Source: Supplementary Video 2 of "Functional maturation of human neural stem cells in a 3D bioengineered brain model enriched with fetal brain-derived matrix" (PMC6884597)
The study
The authors grow human induced neural stem cells (reprogrammed from neonatal foreskin fibroblasts) in ring-shaped porous silk scaffolds filled with collagen I gel, with or without decellularized pig brain extracellular matrix (ECM) from fetal or adult brain. They test how the ECM affects differentiation into neurons and astrocytes and the cells' activity.

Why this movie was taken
It is one of six recordings of spontaneous calcium activity (fetal ECM, adult ECM or no ECM, at 3 or 7 months). This one is a construct with adult brain ECM at 7 months. Cells are loaded with the calcium dye Fluo-4 (brighter when calcium rises; not specific to one cell type), shown in greyscale, single panel, imaged at 37 °C on a Keyence BZ-X700. No stimulus is described. Recorded at 20 frames per s; 500 frames, so about 25 s of real time, played at 50 frames per s. Some frames in the file appear to be repeats. No clock or scale bar.

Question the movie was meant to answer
Do cells in this construct show spontaneous calcium changes, and if so in which cells, how often, and are they coordinated?

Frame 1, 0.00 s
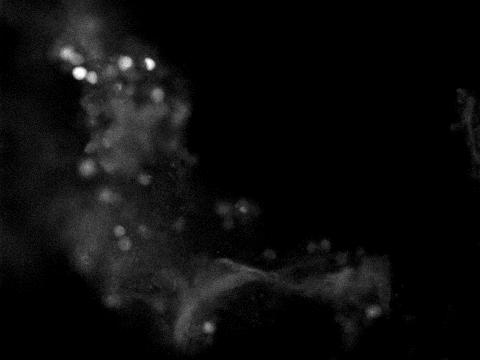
Human induced neural stem cells have had seven months in this silk and collagen construct, supplemented with adult brain ECM, to differentiate into neurons and astrocytes. Fluo-4 reports cytosolic calcium in any cell that loads it. In neurons generally, firing opens voltage-gated calcium channels, giving a rise within tens to hundreds of milliseconds and a decay over about a second or more as pumps and exchangers clear the ion. Astrocytes more often release calcium from the ER through IP3 receptors, over seconds. With no stimulus described, the recording asks whether cells generate such events themselves, and whether synapses or gap junctions make neighbours rise together.

At the start, the cells form a patchy tissue rather than an even network. Rounded cell bodies crowd its upper end, a few sit isolated along the lower strand, and blurred cells deeper in the gel add haze. The smooth curved band linking the lower parts could be bundled processes or dye-stained or autofluorescent scaffold.

A few somata in the upper cluster far outshine the rest. They may be mid-transient, but high resting calcium, heavier dye loading or failing calcium control in stressed cells would look the same. One frame shows neither activity nor cell type; only changes over time can.

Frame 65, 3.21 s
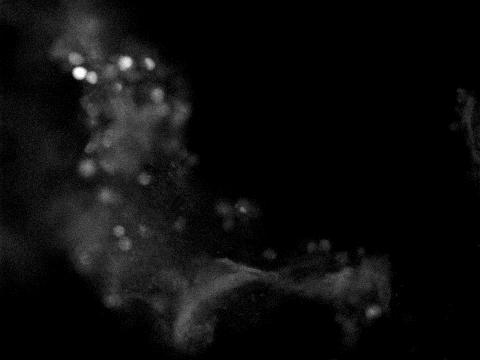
Several cells are already firing rhythmically without a stimulus. The isolated soma just above the curved band and the larger soma of the small group above it both pulse about every 0.65 to 0.7 s, near 0.1, 0.75, 1.35, 2.0 and 2.7 s, each within about 0.1 s of the other. A soma on the right side of the upper cluster repeats about every 0.9 s, and the lower-strand tip cell ripples roughly every 0.26 s without returning to baseline. Fast rises and near-complete recovery between pulses fit spike-driven calcium entry in neurons better than slow astrocyte release, though Fluo-4 cannot identify the cells.

Others act only once: a small soma at the strand's upper edge flashes near 1.2 s, while a soma just inside the upper cluster's outer edge and one below the band begin bright and decay within about half a second, so their rises came before the recording.

One bright upper soma ripples about every 0.4 s until 2.2 s, then declines smoothly, as if it stopped firing and cleared its accumulated calcium. Its brightest neighbours stay nearly constant. No wave or network-wide burst appears.

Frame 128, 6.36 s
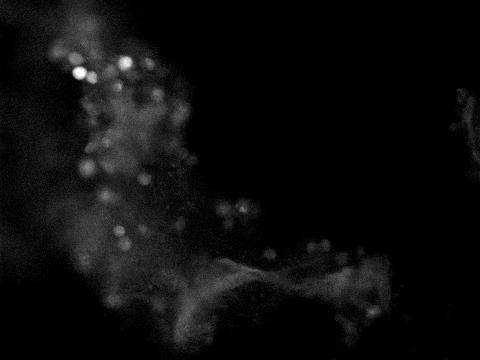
More cells join the rhythmic ones. The outermost soma of the upper cluster, quiet until now and lying just outside the soma that began the recording bright, rises abruptly near 4.1 and 5.6 s. Each rise comes within about 0.1 s and decays with a time constant near 0.6 s, which fits a spike or short burst in a neuron, though Fluo-4 cannot confirm the type.

The larger cell above the band and the isolated soma below it keep pulsing together near 3.4, 4.05, 4.65, 5.35 and 6.1 s, within about 0.1 s each time. Cells with similar periods can align by chance, but staying aligned over so many slightly irregular cycles suggests a link or shared drive. The right-side cluster soma, by contrast, falls silent.

The bright upper soma that stopped rippling loses calcium along a smooth decline, with a time constant of about 1 s. That is clearance after sustained firing and need not mean a glial cell. A cell beside the lower-strand tip flashes near 5.75 s, shortly after the outermost soma's second rise; the first rise has no such partner. The brightest somata change little.

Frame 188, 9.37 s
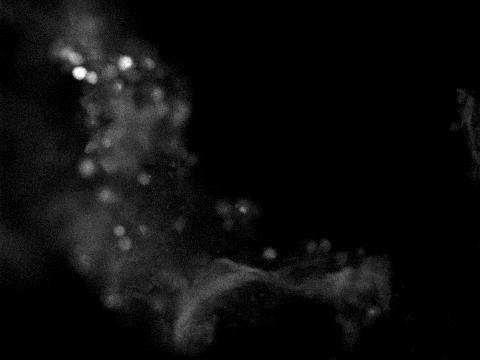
The pair above the band keeps step, then separates. The larger cell of the small group and the isolated soma just above the band fire together near 6.7, 7.4 and 8.2 s, so they have now pulsed one for one for about thirteen cycles in just over 8 s. Such persistence is unlikely if each cell varies independently, and suggests shared drive or a connection, although only stimulation could show which. The isolated soma then fires near 8.9 s, while the larger one starts to rise only near 9.2 s, so any link is not obligatory.

The right-side cluster soma resumes near 7.75 s after almost 5 s of silence and fires again near 8.6 s. A cell at the cluster's right margin gives a single larger transient near 8.15 s, clearing over about a second. The cell beside the larger one shows slower, smaller elevations near 7.2 and 8.9 s.

Near 9.27 s the soma just inside the cluster's outermost cell brightens, while its very bright neighbours stay nearly constant. Many signals jump at that moment, so a few frames are probably missing and the exact onset is uncertain. No spreading wave or common burst appears.

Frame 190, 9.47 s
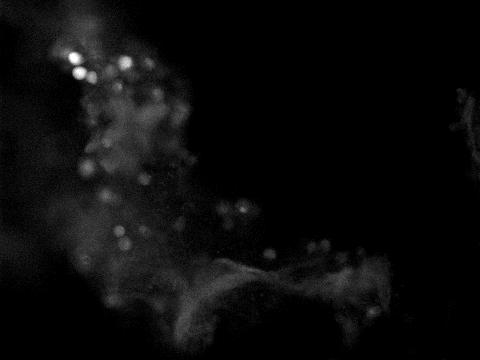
Two adjoining cells in the upper cluster fire in quick succession. The soma touching the very bright, steady cell roughly doubles its Fluo-4 signal, from moderate to near the top of the display range, within about 0.1 s. So fast an onset fits a spike or brief burst opening voltage-gated calcium channels better than slow IP3-driven ER release, though Fluo-4 still cannot prove the cell type. Neighbouring somata keep their positions and sharpness, so a focus shift is unlikely.

The soma just outside it had risen about 0.2 s earlier and is now slowly clearing its calcium. That order could mean one cell excited the other, or chance; a single pairing cannot decide. The very bright cell on its other side does not rise with it, so contact alone is not sharing calcium on this timescale.

The rest of the tissue, including the band, dims by about 15% in the same step, as expected if the display rescales to its brightest cell rather than if calcium fell everywhere. No other cell shows a comparable rise.

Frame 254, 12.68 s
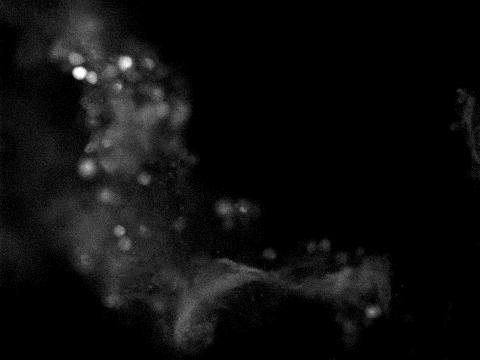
The upper-cluster cell that fired at 9.5 s has lost about two thirds of its rise by 10.1 s and clears the rest over the following seconds, while the bright cell touching it stays steady. Activity does recur nearby: the cluster's outermost soma fires near 10.0 and 11.1 s. No fixed order links these cells, so spread between them is unproven.

The larger soma above the curved band keeps firing, near 9.6, 10.7, 11.0, 11.9 and 12.5 s. The right-side cluster soma, in a different part of the tissue, rises within about 0.15 s of each of these, the first sign that the two might be linked. Some frames seem to be missing between about 10.7 and 11.1 s, where every active cell jumps at once, so the matches there count for little. The isolated soma below the group no longer keeps step: it fires near 10.3, 10.9, 11.6 and 12.2 s and is falling at 12.7 s.

The lower-strand tip cell, which had nearly subsided, fluctuates strongly again. A previously silent soma in the upper cluster fires first near 12.2 s. Activity thus shifts among individual cells without a network-wide burst.

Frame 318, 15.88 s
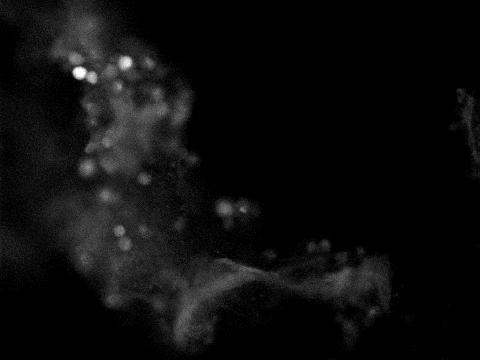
Lower-strand cells keep firing at different paces. The small soma at the strand's upper edge fires near 12.95 s, its first event since 1.2 s, and again near 14.35 s; both transients are similar in size and clear within about a second. The isolated soma nearer the band pulses near 13.05, 14.1 and 15.05 s, so its interval has lengthened from about 0.7 to 1 s, which suggests weaker drive or lower excitability.

The larger cell above the band stays faster, firing near 13.15, 13.85, 14.35, 15.15 and 15.85 s. The right-side cluster soma fires alone near 13.5 s, then accompanies it within about 0.1 s near 14.35, 15.1 and 15.9 s, which strengthens the case for a selective link. The cell beside the larger one shows a broad elevation from 13.8 to about 15 s, too slow to match its neighbour's pulses; sustained weak firing or slower release could produce it.

The upper-cluster soma that first fired near 12.2 s repeats near 13.4 and 15.0 s. The tip cell stops pulsing and sinks toward baseline over about two seconds, probably clearing accumulated calcium. The brightest upper somata remain nearly steady.

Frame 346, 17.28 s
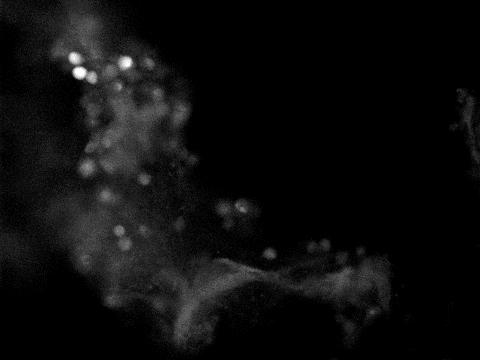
The upper-cluster cell seen firing at 9.5 s begins to rise again near 17.2 s and is bright by 17.3 s, without a matching rise in the steady cell it touches. Before that, several cells fire singly. The small soma at the strand's upper edge jumps within about 0.1 s near 16.25 s, then decays to near baseline by 17.3 s, a fast-rise, slower-fall shape that fits spike-driven calcium entry followed by pump and exchanger clearance. Its last intervals are about 1.4 and 1.9 s, so it is not a regular pacemaker. A large soma at the left margin of the upper cluster flashes at the same moment, probably by chance, since it missed the strand cell's earlier events.

The isolated soma nearer the band keeps its slower pace, firing near 16.15 and 17.1 s.

The larger cell above the band fires near 16.65 s and the right-side cluster soma about 0.1 s later, while another upper-cluster soma also rises near 16.65 s. The first two have now matched on four successive beats, but most cells do not join them.

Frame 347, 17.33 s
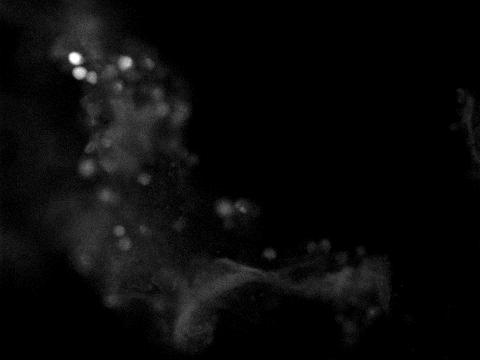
Three separate cells raise their calcium in a single frame step of about 50 ms. The larger cell in the small group above the curved band goes from dim and diffuse to the brightest in its group, the right-side cluster soma begins its own clear rise, and the upper-cluster cell that started rising just before surges to saturation. Onsets so abrupt fit spikes or short bursts opening voltage-gated calcium channels better than IP3-driven ER release. The larger cell's event comes about 0.7 s after its last, close to its usual interval.

The cell beside it does not rise, so contact alone is not sharing calcium on this timescale. The larger cell and the right-side soma again rise together, as they have for several beats, which favours shared input or a selective connection. The upper cell was silent during those earlier matches, so its coincidence now may be chance.

Nearly everything else dims together, including the band and the steady cells, because the display rescales to the surging upper cell; it is not calcium clearance. The other two cells rise against that dimming.

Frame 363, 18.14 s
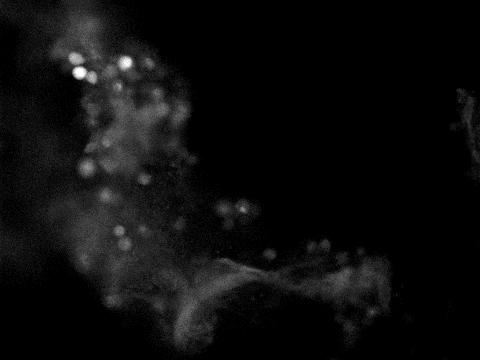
Two cells in different parts of the tissue keep rising together, which suggests a functional link. The larger cell above the curved band loses most of its latest transient by 17.6 s, fires again near 17.85 s and is falling by 18.1 s. The right-side cluster soma rises at almost the same moment, continuing a one-for-one match since about 14.3 s. Shared synaptic input or a connection between them is plausible. A blurred soma beside the right-side one, pulsing about every 0.5 s, keeps its own timing, as does the cell next to the larger one, so this would be a selective link rather than a spreading wave.

The upper-cluster cell, meanwhile, clears its calcium steadily, losing about three quarters of its rise by 18.1 s; its apparently prolonged brightness at first reflects display rescaling. Its bright neighbour stays high. The isolated soma just above the band decays by 17.7 s and gives only a small, brief pulse near 18.0 s, weaker than its earlier ones.

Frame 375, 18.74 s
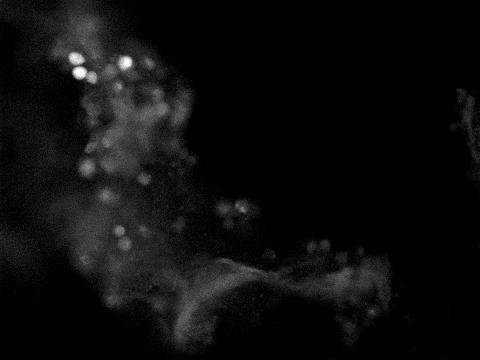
The upper-cluster cell fires again before fully clearing its previous load: it roughly doubles to saturation near 18.2 s, and the rest of the tissue dims together in that step because the display rescales to it. It then loses most of this new rise by 18.74 s, as fast as before, although rescaling keeps it looking bright. About 0.9 s separates this onset from the last, against several seconds of quiet after 9.5 s, so it may have entered a more excitable phase or received stronger input. The cell touching it shows no separate rise.

The larger cell above the curved band rises again near 18.35 s and the right-side cluster soma about 0.1 s later, before both fade. Another near-coincident rise strengthens the case for a selective link or shared drive, but sampling here is too coarse to show direction.

Other cells also fire: an upper-cluster soma near 18.2 s, a small cell in the group above the band near 18.3 s and one at the cluster's right margin near 18.4 s. Their rises are spread over about 0.2 s and do not form one burst. The isolated soma just above the band falls to near baseline.

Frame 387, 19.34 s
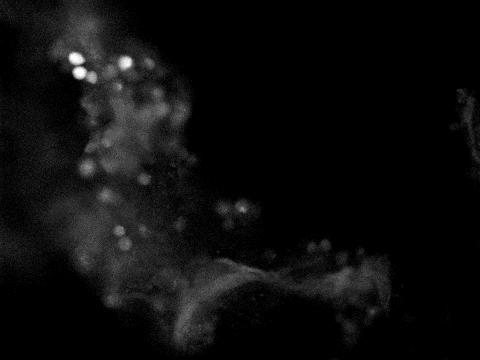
The upper-cluster cell fires a third time in quick succession, and the selective pairing elsewhere in the tissue recurs. The upper cell is losing calcium until 18.84 s, then its Fluo-4 signal jumps to saturation by 18.94 s. Its last two intervals are about 0.9 and 0.7 s, supporting a more excitable phase or stronger drive. The other cells dim together at that jump and recover by 19.34 s, too uniformly to be calcium clearance; the display rescales to this brightest cell, so their gradual recovery tracks its decay.

Despite the dimming, the larger cell above the curved band rises by about 19.0 s, and the right-side cluster soma rises near 19.1 s as it fades. This repeats the roughly 0.1 s lag seen near 18.4 s, which hints that the first cell leads, although a shared input reaching both, or different rise times, could also produce it.

The isolated soma just above the band, which had pulsed about every second, shows no pulse at its expected time near 19.0 s. It seems to have fallen silent, perhaps through lost input or reduced excitability.

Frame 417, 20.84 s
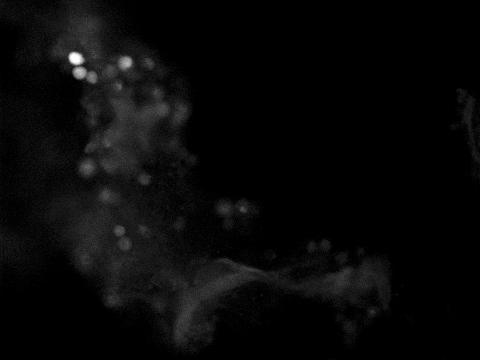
The upper-cluster cell settles into repeated firing, with new rises near 19.6, 20.15 and 20.75 s. Intervals of about 0.6 s leave it time to clear only part of each load: it falls below the steady cell it touches just before some rises and far outshines it after the last, at 20.84 s. This pattern fits spikes or short bursts in a neuron, though Fluo-4 cannot confirm that. The rest of the tissue dims uniformly at each rise, best explained by display rescaling, so no other cell need have lost calcium.

The larger cell above the curved band fires near 19.5, 20.05 and 20.6 s and stands raised against the dimming at 20.84 s. The right-side cluster soma rises within about 0.1 s each time, near 19.6, 20.1 and 20.55 s, so their one-for-one match continues. The order is not fixed, since the right-side cell is level or slightly ahead at the third event. The upper cell fires at a similar pace, about 0.1 to 0.15 s after the larger one on each beat, but a brief run at nearly equal periods can arise by chance.

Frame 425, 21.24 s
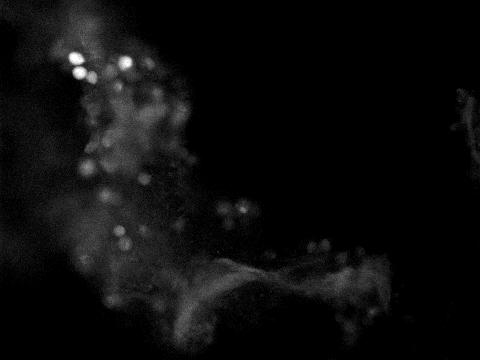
The upper-cluster cell is clearing the calcium from its latest burst, although its own Fluo-4 signal looks saturated at first. The steady cell it touches climbs toward the same brightness by 21.24 s while the band and all the haze brighten in proportion. A tissue-wide calcium rise would not lift the band and haze so evenly, so the display is rescaling as its brightest cell fades. Pumps and exchangers would account for this gradual loss over about 0.4 s.

The larger cell above the curved band dims through 21.04 s and stays low, against that brightening, so its fall is real. The right-side cluster soma stood out at 20.84 s and also sinks into its surroundings: both are clearing their last near-coincident transients, which keeps a selective link or shared drive plausible. The lower-strand tip cell is no longer pulsing and changes only with the display. The blurred soma beside the right-side cell starts a new pulse near 21.15 s on its own rhythm, so firing next to that cell is not enough to recruit it at once.

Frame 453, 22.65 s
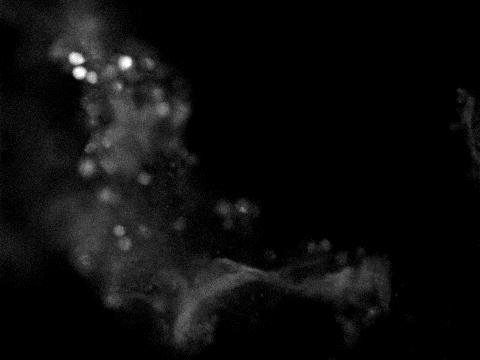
Several cells fire close together for one beat, then scatter again. Near 21.3 s the cluster's outermost soma rises for the first time since 11.1 s and the right-side cluster soma rises with it. About 0.1 s later the upper-cluster cell, the larger cell above the curved band and a small cell in its group follow. Five cells within roughly 0.15 s is the nearest approach to a shared event so far. With most of these cells repeating every 0.5 to 0.9 s, chance alignment remains plausible, and most of the tissue stays quiet.

The upper cell bursts again near 21.95 s, about 0.6 s later. Its rises are read from its touching neighbour, the band and the haze, which dim together each time and recover by 22.65 s, as rescaling predicts.

The larger cell and the right-side soma then lose step. The right-side soma fires near 21.7 s while the larger cell is low, the larger cell fires near 22.2 s, and the right-side soma follows only near 22.6 s, almost 0.4 s later. After about twelve matched beats, this argues for weak or intermittent coupling, or two similarly paced cells drifting apart, rather than one driving the other at a fixed lag.

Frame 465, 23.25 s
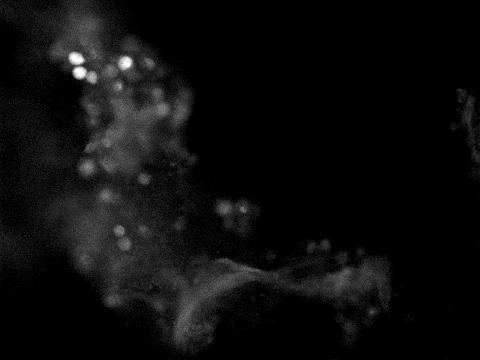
A blurred, previously silent soma beyond the upper cluster's far edge, probably lying deeper in the gel, fires for the first time: it more than doubles in a single step by 22.75 s and then decays over about half a second. A cell at the cluster's right margin rises just afterwards, near 22.8 s, its fourth event, and the upper-cluster cell bursts again at about the same moment, roughly 0.7 s after its last. The upper cell's clearance shows as a shared recovery of its touching neighbour, the band and the haze by 23.25 s. These near-coincident rises have no earlier counterpart, so a causal chain between the cells would be a guess.

The larger cell above the curved band stays low until 23.05 s, then fires sharply by 23.15 s, about 0.9 s after its last rise. The right-side cluster soma, which had been clearing its own late transient, rises about 0.1 s later, as does a small cell in the larger one's group. The previous pair was separated by almost 0.4 s, so the larger and right-side cells are back in step after slipping, which fits weak coupling but also similarly paced independent cells. The immediate neighbour does not join, and no common burst appears.

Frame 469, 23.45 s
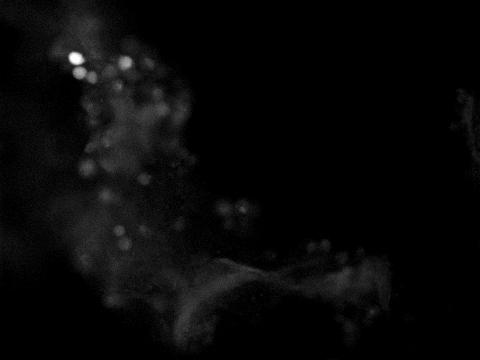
The upper-cluster cell fires again between 23.35 and 23.45 s, about 0.7 s after its last burst, so its active phase continues. It stays at the top of the display range while the cell touching it, the band and the haze all dim in one step. As before, this fits rescaling to a sudden rise in the brightest cell, and the intervals of roughly 0.5 to 0.7 s suggest repeated spike bursts with partial calcium clearance between them.

The larger cell above the curved band is now clearing calcium. It fades by 23.35 s while its neighbour holds, so that fall is real. The right-side cluster soma is still near its peak at 23.35 s and has barely begun to decline at 23.45 s; it only blends into its surroundings because the display dims. Its transient therefore started, and will clear, about 0.1 s later than the larger cell's, which is compatible with weak coupling but too close to the sampling interval to show it. Neither cell rises with the upper cell's burst, so that burst appears to remain local.

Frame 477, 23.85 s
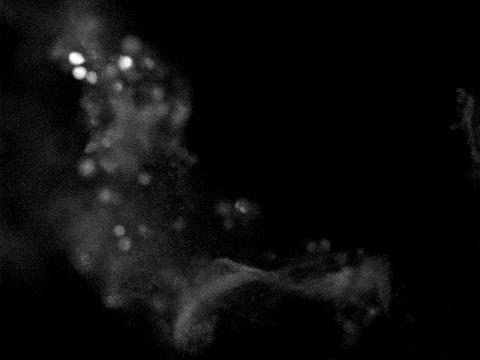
The blurred soma beyond the upper cluster's far edge, probably lying deeper in the gel, fires a second time without a stimulus: having cleared most of its first transient, it is barely visible at 23.80 s and stands out clearly at 23.85 s. The two onsets are about 1.1 s apart and each takes about 50 ms, which fits spike-driven calcium entry better than IP3-driven ER release. A cell silent for more than 22 s has therefore begun to repeat, another sign that activity shifts among cells. The brighter cell just below it and the others nearby show no matching jump, so the event looks local.

The cell in its active phase is meanwhile clearing its last burst. The cell touching it, the band and the haze brighten together over 0.4 s, as expected from display rescaling rather than shared calcium entry. The larger cell above the curved band and the right-side cluster soma simply clear their last transients, so this interval adds nothing for their suspected link, but the cell beside the larger one rises slightly and slowly from about 23.65 s.

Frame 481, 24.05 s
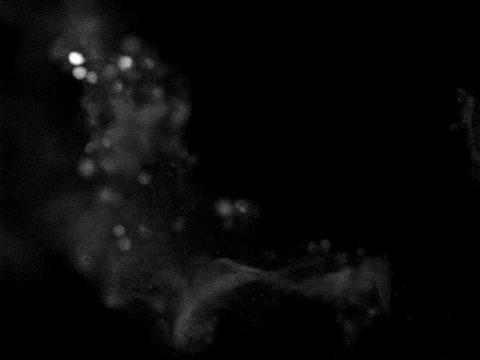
The larger cell above the curved band fires again, about 0.9 s after its last sharp rise. Its Fluo-4 signal lifts by 24.00 s and is clearly the brightest in its group by 24.05 s. A rise over roughly 0.1 s fits spike-driven calcium entry. The cell beside it, which had crept up slowly, holds its level and only appears to dim with the display, so the fast event is confined to one cell.

The upper-cluster cell bursts almost simultaneously, about 0.65 s after its last burst. It stays at the top of the display range while the cell touching it, the band and the haze dim together between 24.00 and 24.05 s, again as expected from rescaling. The larger cell's rise against that dimming is therefore real, and the two onsets fall within the same frame or two. At the upper cell's previous burst the larger cell was fading, so this match is probably chance overlap.

The right-side cluster soma shows no separate rise yet, although a delayed one could still follow. The deeper far-edge soma stays visible and is slowly clearing its calcium.

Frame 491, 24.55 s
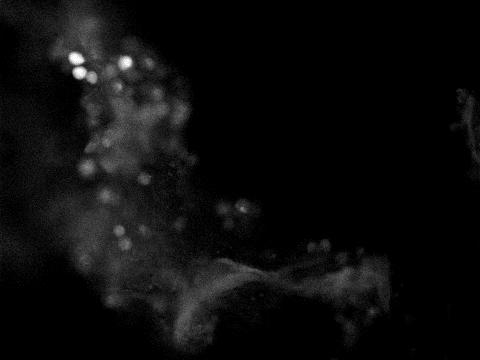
The right-side cluster soma does follow the larger cell above the curved band, so their suspected link gains one more near-match. The right-side soma emerges from the haze between 24.15 and 24.20 s, about 0.15 s after the larger cell's onset, and decays until it merges back by 24.55 s. A small cell in the larger one's group rises at the same time as the right-side soma, as it also did near 23.2 s. That repeated order fits weak coupling or an input reaching all three, but with delays shifting between events, similarly paced cells remain possible.

The larger cell itself has cleared only part of its transient by 24.15 s and most of it by about 24.3 s, then stays low, while the cell beside it changes little.

The deep far-edge soma fades over this half second even as the display brightens, so its loss is real; a fast rise and slower clearance strengthen the spike-driven reading of that event. The upper-cluster cell peaks near 24.15 s, after which the cell touching it, the band and the haze brighten together, so it is clearing its last burst with no new one.

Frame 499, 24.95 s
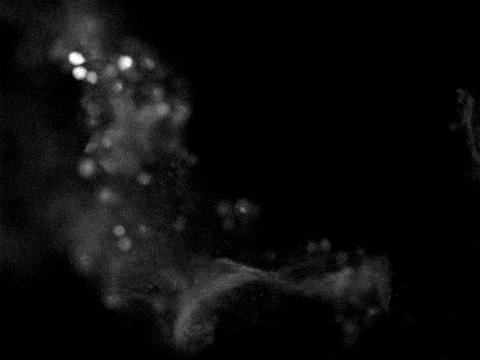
The right-side cluster soma fires without its usual companion, so it does not need the larger cell above the curved band. It is lost in the haze through 24.80 s and stands out by 24.85 s, a rise within about 50 ms that again fits spike-driven calcium entry, about 0.7 s after its last onset. The larger cell has been quiet since its rise near 24.0 s. Intrinsic pacing or other input is enough for this event, although one solitary rise does not cancel the many matched ones.

The upper-cluster cell bursts once more near 24.6 s, roughly 0.6 s after the previous burst: its touching neighbour, the band and the haze dim together, then recover by 24.95 s, as rescaling predicts.

Over the recording, more than twenty neuron-like cells are active without a stimulus, many repeating every 0.3 to 1 s and others firing only once to five times. Neither waves nor network-wide bursts are visible. Two pairs, however, keep one-for-one timing over many beats: the larger cell with the isolated soma early on, and with the right-side soma later. Some selective coordination is therefore likely, while cell identity and the connections behind it remain unproven.

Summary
After seven months with adult brain ECM, more than twenty cells in this construct raise and clear cytosolic calcium without a described stimulus. Fast Fluo-4 rises, often within 0.1 s, followed by decays with time constants of about 0.2 to 0.7 s, fit spike-driven calcium entry, then removal by pumps and exchangers, although spikes themselves were not recorded.

Several cells are rhythmic from the start. The larger cell above the band fires throughout, about every 0.5 to 1 s. The isolated soma near the band pulses every 0.7 s, slows to about 1 s, and falls silent after 18 s. The right-side cluster soma pauses from about 3 to 7.7 s, then fires to the end, and the tip cell ripples every 0.26 s early on, then subsides by about 15 s. Other cells act rarely: the small strand-edge soma near 1.2, 12.95, 14.35 and 16.25 s; the cluster's outermost soma near 4.1, 5.6, 10.0, 11.1 and 21.3 s; a deep far-edge soma only near 22.7 and 23.8 s. One upper-cluster cell fires sharply at 9.5 s, then repeatedly from about 17.3 s to the end. Its very bright neighbour stays nearly steady, and many cells show no clear event.

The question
Spontaneous calcium changes are clear, in the upper cluster, above the band and along the lower strand; the cell types remain unknown. Many cells repeat every 0.3 to 1 s, others only once to five times. No wave or network-wide burst appears, unlike the synchronized oscillations reported in some 3D human neuron and astrocyte cultures [PMC7581002]. Coordination is selective: the larger cell above the band and the isolated soma fire one for one for thirteen beats until about 8.3 s, within about 0.13 s. From 9.5 s the larger cell and the right-side cluster soma match on 18 of 22 beats within about 0.16 s, roughly twice the chance expectation. Slips near 22 s and a solitary rise at 24.8 s show that this timing is not obligatory, and coupling is unproven. Repeated and probably missing frames, for example near 9.25 and 10.8 s, blur exact timing. One construct cannot show an ECM effect.

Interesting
First, the upper-cluster cell switches from sparse to repeated firing near 17 s, then bursts about every 0.5 to 0.9 s, enough to rescale the display each time. This could reflect slow intrinsic bursting or stronger synaptic input. I am confident of the switch, not its cause. Patch clamp with calcium imaging, tetrodotoxin, and glutamate and GABA receptor blockers would separate these.

Second, the larger cell above the band keeps time first with one cell, then with another, while cells beside them keep their own timing. This could mean selective, weak connections or shared input; similarly paced independent cells are less likely but not excluded, since the pairs were picked from many. Confidence is moderate. Longer unscaled recordings tested against shuffled intervals, then stimulation of one cell, would decide.

Third, a few somata stay very bright throughout. They might hold high resting calcium, be stressed, or simply carry more dye. Near-steadiness is fairly certain, though saturation could hide small changes. Another bright soma rippled and then dimmed once it stopped, so brightness alone can also reflect sustained firing. Ratiometric calcium imaging and a viability dye, followed by neuronal and GFAP staining of the same cells, would test this and identify them.

